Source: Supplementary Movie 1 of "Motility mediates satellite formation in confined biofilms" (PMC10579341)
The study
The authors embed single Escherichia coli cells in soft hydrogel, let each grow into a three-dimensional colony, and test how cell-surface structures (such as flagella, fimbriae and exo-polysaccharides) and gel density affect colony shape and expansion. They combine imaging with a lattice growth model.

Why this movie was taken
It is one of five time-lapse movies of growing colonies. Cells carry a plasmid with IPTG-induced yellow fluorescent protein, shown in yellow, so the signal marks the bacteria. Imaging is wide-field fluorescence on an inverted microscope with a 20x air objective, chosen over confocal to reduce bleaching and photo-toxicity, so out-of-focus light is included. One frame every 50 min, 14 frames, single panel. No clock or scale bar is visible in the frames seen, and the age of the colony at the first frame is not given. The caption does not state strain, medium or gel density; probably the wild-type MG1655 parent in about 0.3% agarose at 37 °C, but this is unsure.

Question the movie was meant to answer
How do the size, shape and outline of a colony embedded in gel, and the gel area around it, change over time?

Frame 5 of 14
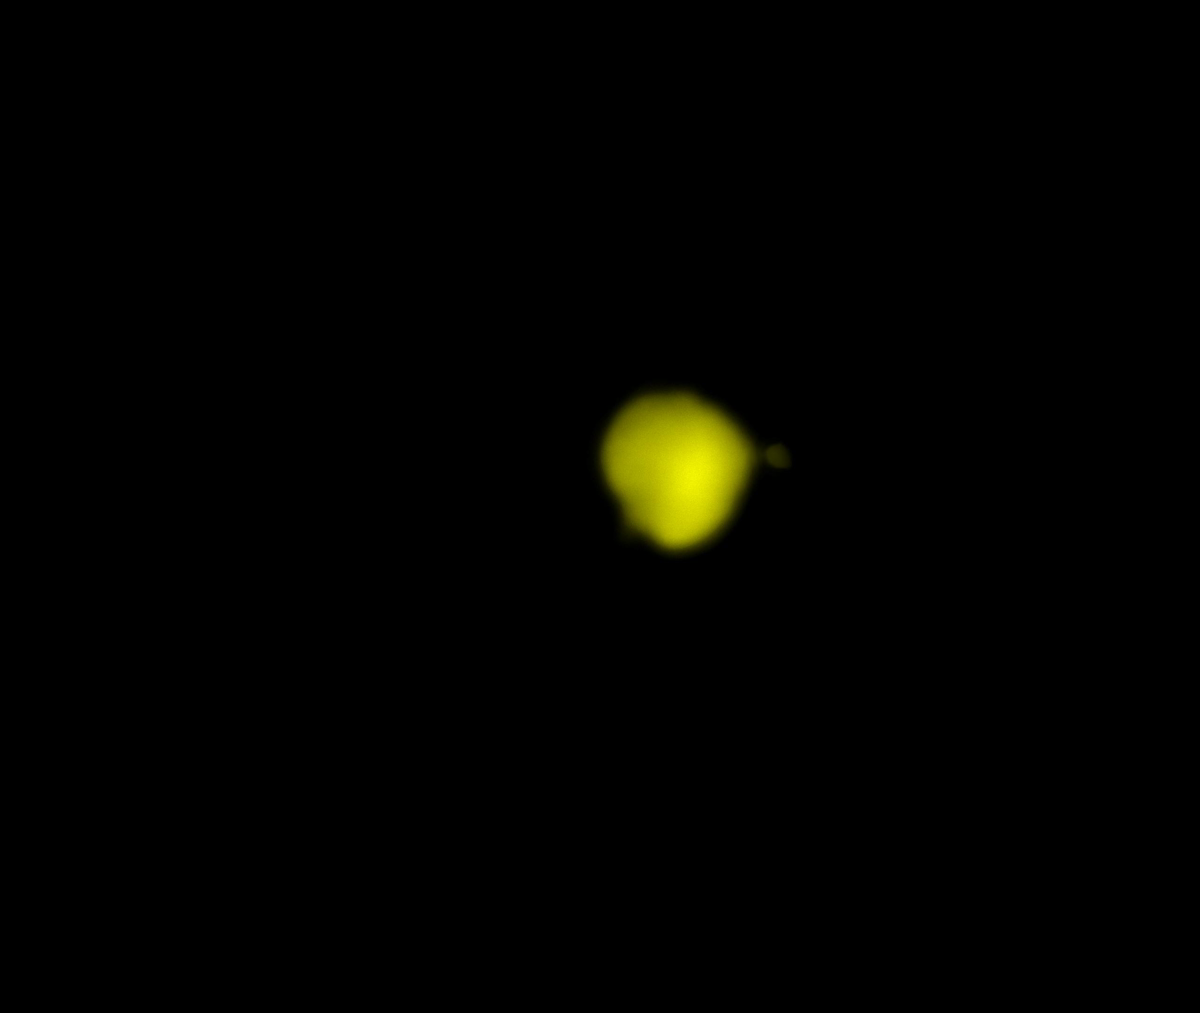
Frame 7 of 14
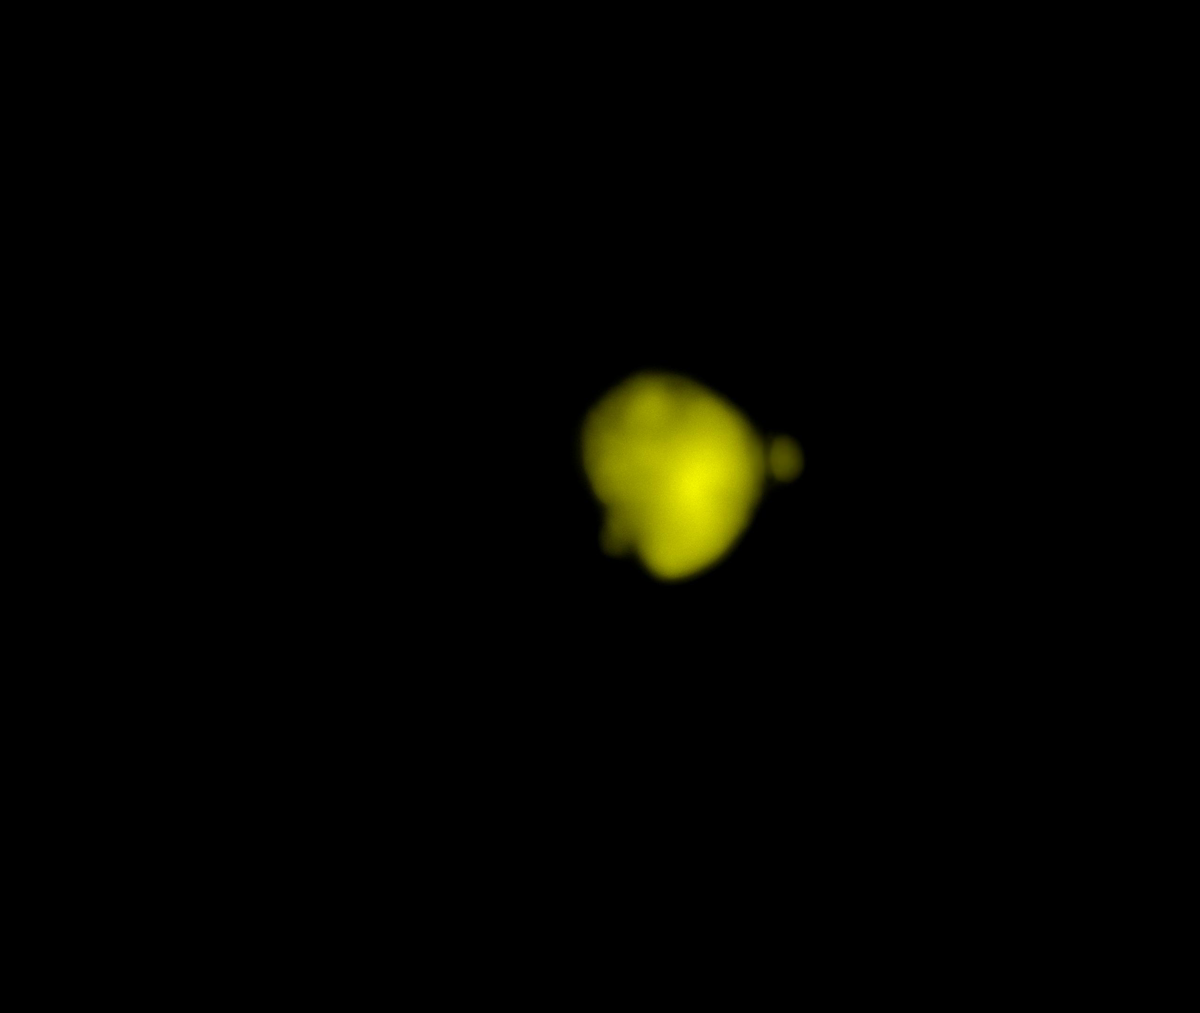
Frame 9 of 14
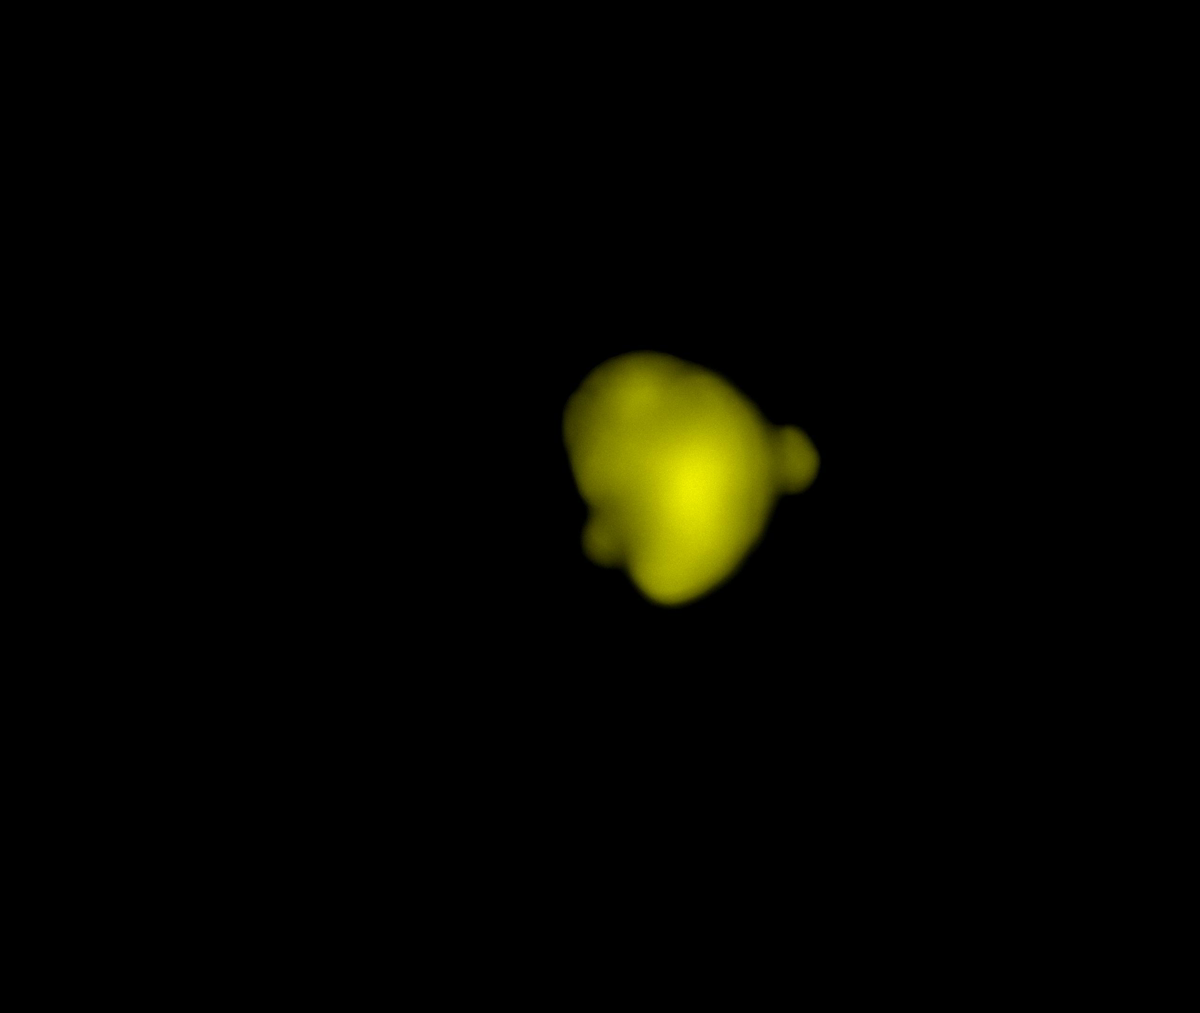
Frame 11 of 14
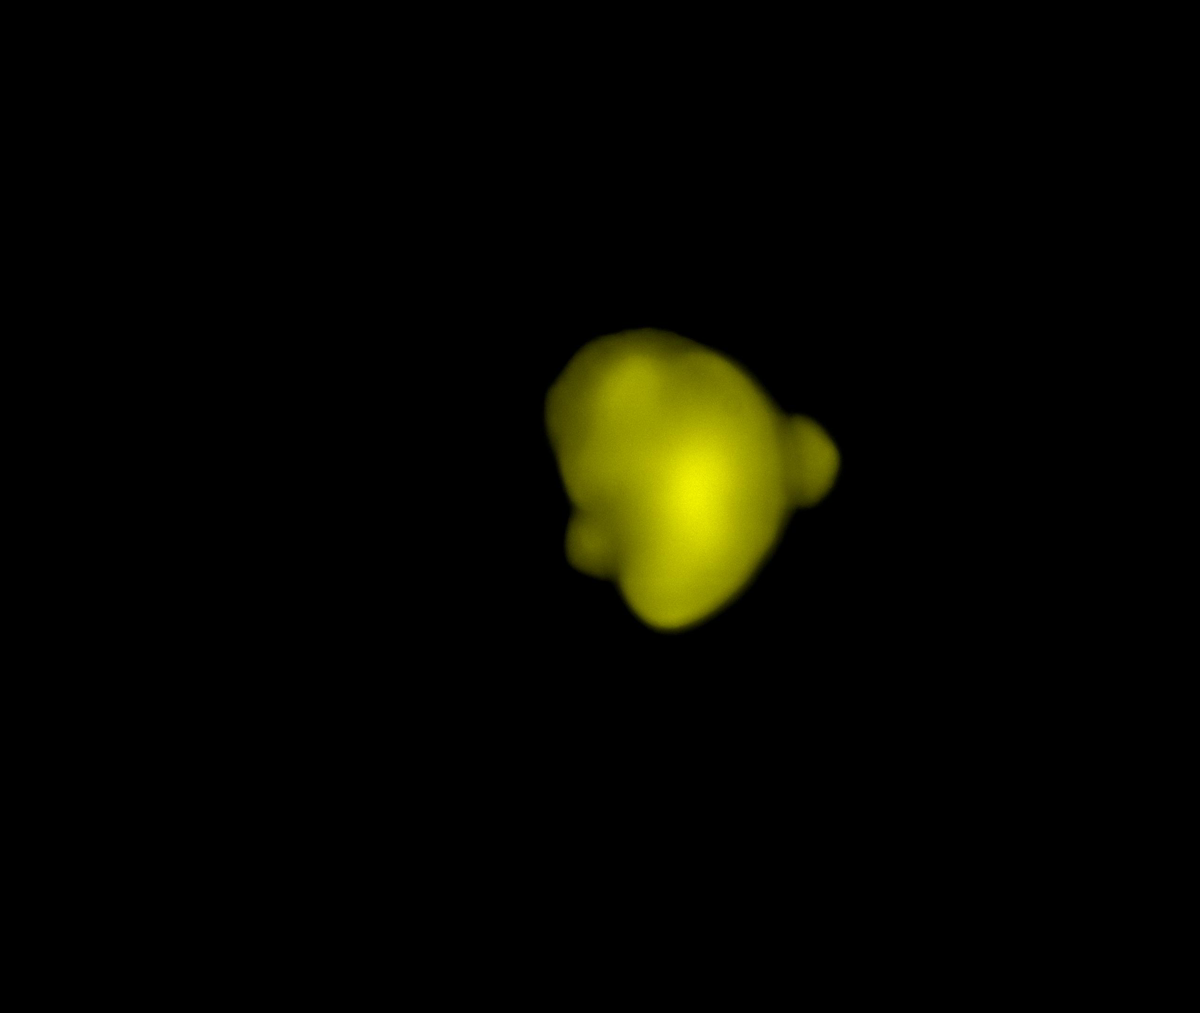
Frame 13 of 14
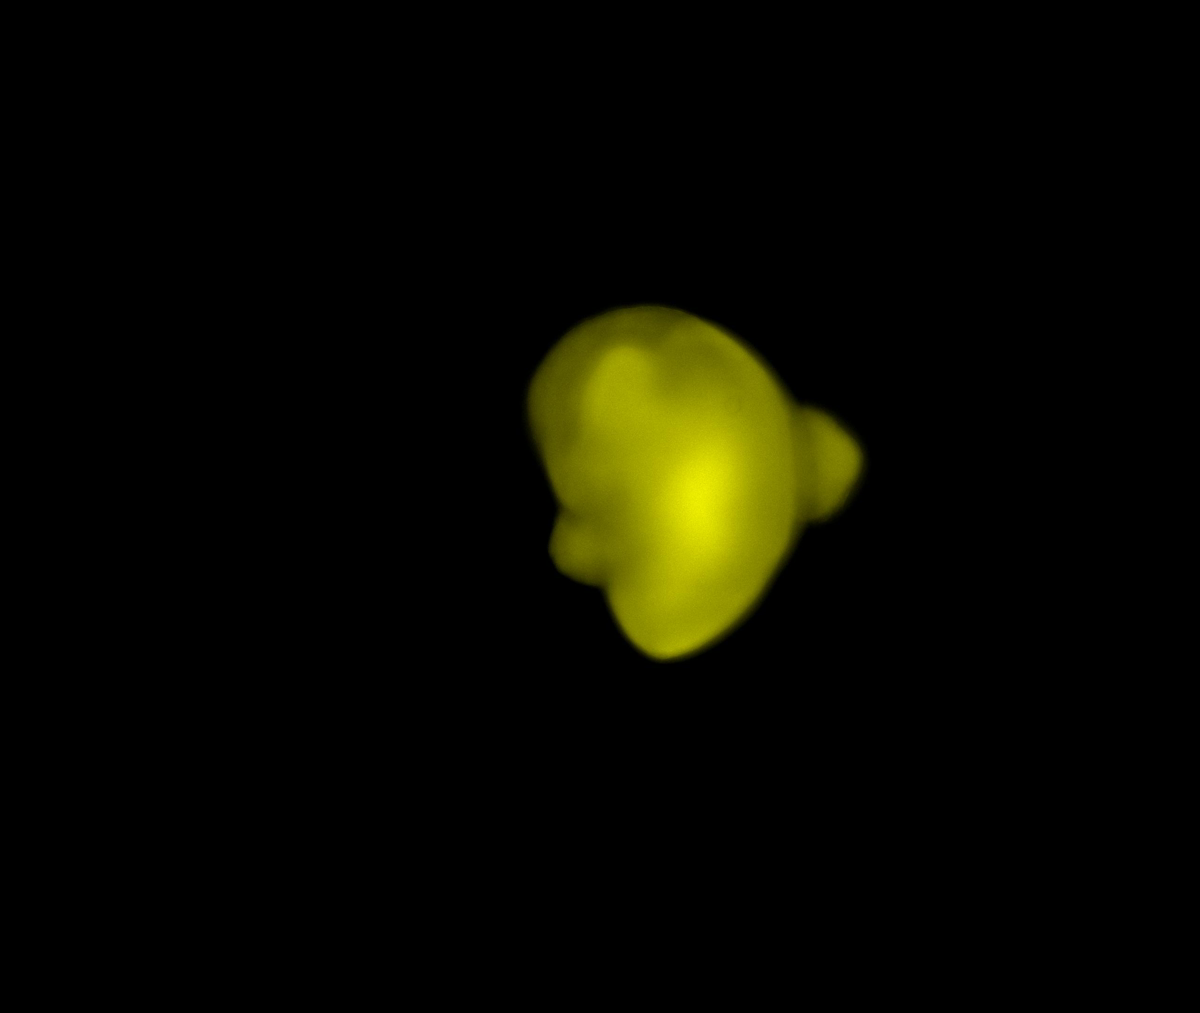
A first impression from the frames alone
The clone's elongation comes largely from one slowed flank, the one facing the breakout, while the breakout restores the missing reach. The notes read the slower width gain after 200 min as a direction of greater gel resistance or poorer supply. Read edge by edge on the contact sheets, the slowing is one-sided. The left front keeps roughly 80% of its early pace. The body edge behind the breakout drops to roughly 40-45% of its early pace from about the time the patch appears. From the founding centre, the upper, lower and breakout fronts end at similar distances, the left front somewhat nearer, and the body edge behind the breakout much nearer. With the breakout included, the clone is only about 1.1 times longer than wide, against about 1.35 without it. Breakout cells may consume nutrients first and starve the flank behind them, gel may be compressed between the two fronts, or pressure may vent through the crack. Reach that stays nearly even around the founding site argues against a soft axis across the whole gel. The body edge under the neck is hard to define, so part of the slowing could be a measuring effect.

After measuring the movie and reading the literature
Colony narrows on both sides, not just one
In one bacterial colony growing in gel, widening fell to about half its early rate while lengthening kept its pace, and the slowing was seen both beside a small outgrowth and on the opposite side, so the outgrowth alone does not account for it.

What could not be tested comes first: the movie holds no gel, nutrient or depth signal, so no cause is shown, and the count is one colony.

A colony of E. coli growing inside soft gel became longer than wide, and a small outgrowth appeared on its right. The first reader proposed that one flank, the one behind the outgrowth, had slowed, and that the outgrowth made up the lost reach.

Several numbers hold. The edge behind the outgrowth fell from 13.1 to 5.4 pixels per frame, a ratio of 0.41. The clone is 1.08 times taller than wide with the outgrowth, about 1.36-1.39 without it. Reach up, down and through the outgrowth is similar.

The central claim, one-sidedness, does not hold. The reader's left front was the leftmost column, which slides onto a faster lobe. Straight opposite the outgrowth the front fell to 0.60, and in frames 9-13 moved at 6.8 against 6.6 behind the outgrowth. Body width gained at half its early rate while length kept 1.05, which drift cannot produce. A brightness contour gave 0.52 behind the outgrowth and 0.42-0.51 on the far side, though the far side also dims.

Some measurements favour the reader. By edge position the flank behind the outgrowth slowed most, the upper neck flank was the slowest clear edge in frames 5-9 (0.53-0.62), and the upper-left lobe barely slowed. Movie 5 is ambiguous behind its satellite: one measure shows mild slowing, another strong.

A feeding shadow fits poorly. The outgrowth was an estimated 0.4% of the body volume when slowing began; the upper flank recovered while it grew, and the lower flank hardly slowed. None of three companion movies with satellites shows a consistent slowed flank, and the one without a clear patch also elongates.

Frames appear rescaled with clipped background. A synthetic overlap put the hidden edge within 4 pixels in frames 5-7, 18 off at frame 8 and useless by frames 11-13. A pointed shoulder before the patch inflates the early rate.

The paper reports satellites forming and merging in these movies, lobed surfaces, and oblate colonies in stiffer gel; its radius curve is averaged over direction. Oblate or lens-shaped colonies in gel are known elsewhere.

I infer lobed, direction-dependent growth plus a merging satellite, about 70%. A brief local hold-up in the closing gap is not excluded, about 12%. 3D imaging with gel beads, against satellite-free colonies, would settle it.

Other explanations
1. Breakout starves the flank behind it: about 5-8%. For: upper neck flank 0.53-0.62 in f5-9. Against: estimated breakout volume 0.4% of the body at frame 5 and 2% at frame 8, from projected areas; the upper flank recovers to 0.97-1.09 while the breakout enlarges; lower flank barely slows; the far left slows too. Untested: nutrients.
2. Gel squeezed in the gap, or pressure vented through a crack: about 10-12% as a contributor. For: slowing coincides with the first visible patch (f4 to f5) and is strongest at the gap. Against: only one neck side slows clearly; does not explain the left; no crack is needed for a motile-founded satellite. Untested: gel strain.
3. Overlap measuring effect: about 60% that it matters after frame 7 (may act together with any other). For: a check synthetic errors. Against: under 4 px in f5-7, when slowing is already seen; the level-100 contour gives 0.52.
4. Drift or refocus: under 10% as main cause. Both horizontal edges slow, so drift alone fails. A refocus may add to the 15-20 px jump at 60-130 deg between frames 4 and 5 (edge widths vary).

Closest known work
Nearest: PMC10579341 (opened, source): same colonies, satellites forming and merging, oblate shape in stiffer gel. Left as new: only the direction-by-direction front speeds in one colony.
PMC10037996 (opened at passages): anisotropic oblate E. coli and S. aureus microcolonies in 3D hydrogel; no satellite.
PMC4664638 (opened at passages, review): embedded colonies lenticular in agar; neighbours within a boundary radius interact; separate colonies, no flank speeds.
PMC10958774 (opened at passages): same field and group, 3D E. coli colonies, Eden model, clusters merging; many founders, genetic sectors.
PMC5902472 and PMC5549765 (abstracts only): diffusion-limited growth; growth in 3D colonies.
PMC8346881 (not opened; cited in PMC10958774): confined-biofilm shape, a lead only.

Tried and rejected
Ray fronts at levels 20 and 40; steepest-fall edge (13); edge sharpness (14); opposite-edge sums (19, 20); body-breakout valley, 5.2-5.6 px/frame, which also shows a slow gap (20); level contours 90-130 (34; movie 2 discarded, centre dark); synthetic overlap (39). Rejected: one-sided slowing, nutrient shadow as main cause, drift as main cause. Not resolved: whether patch or slowing came first within a 50-min step; 3D geometry; any cause.

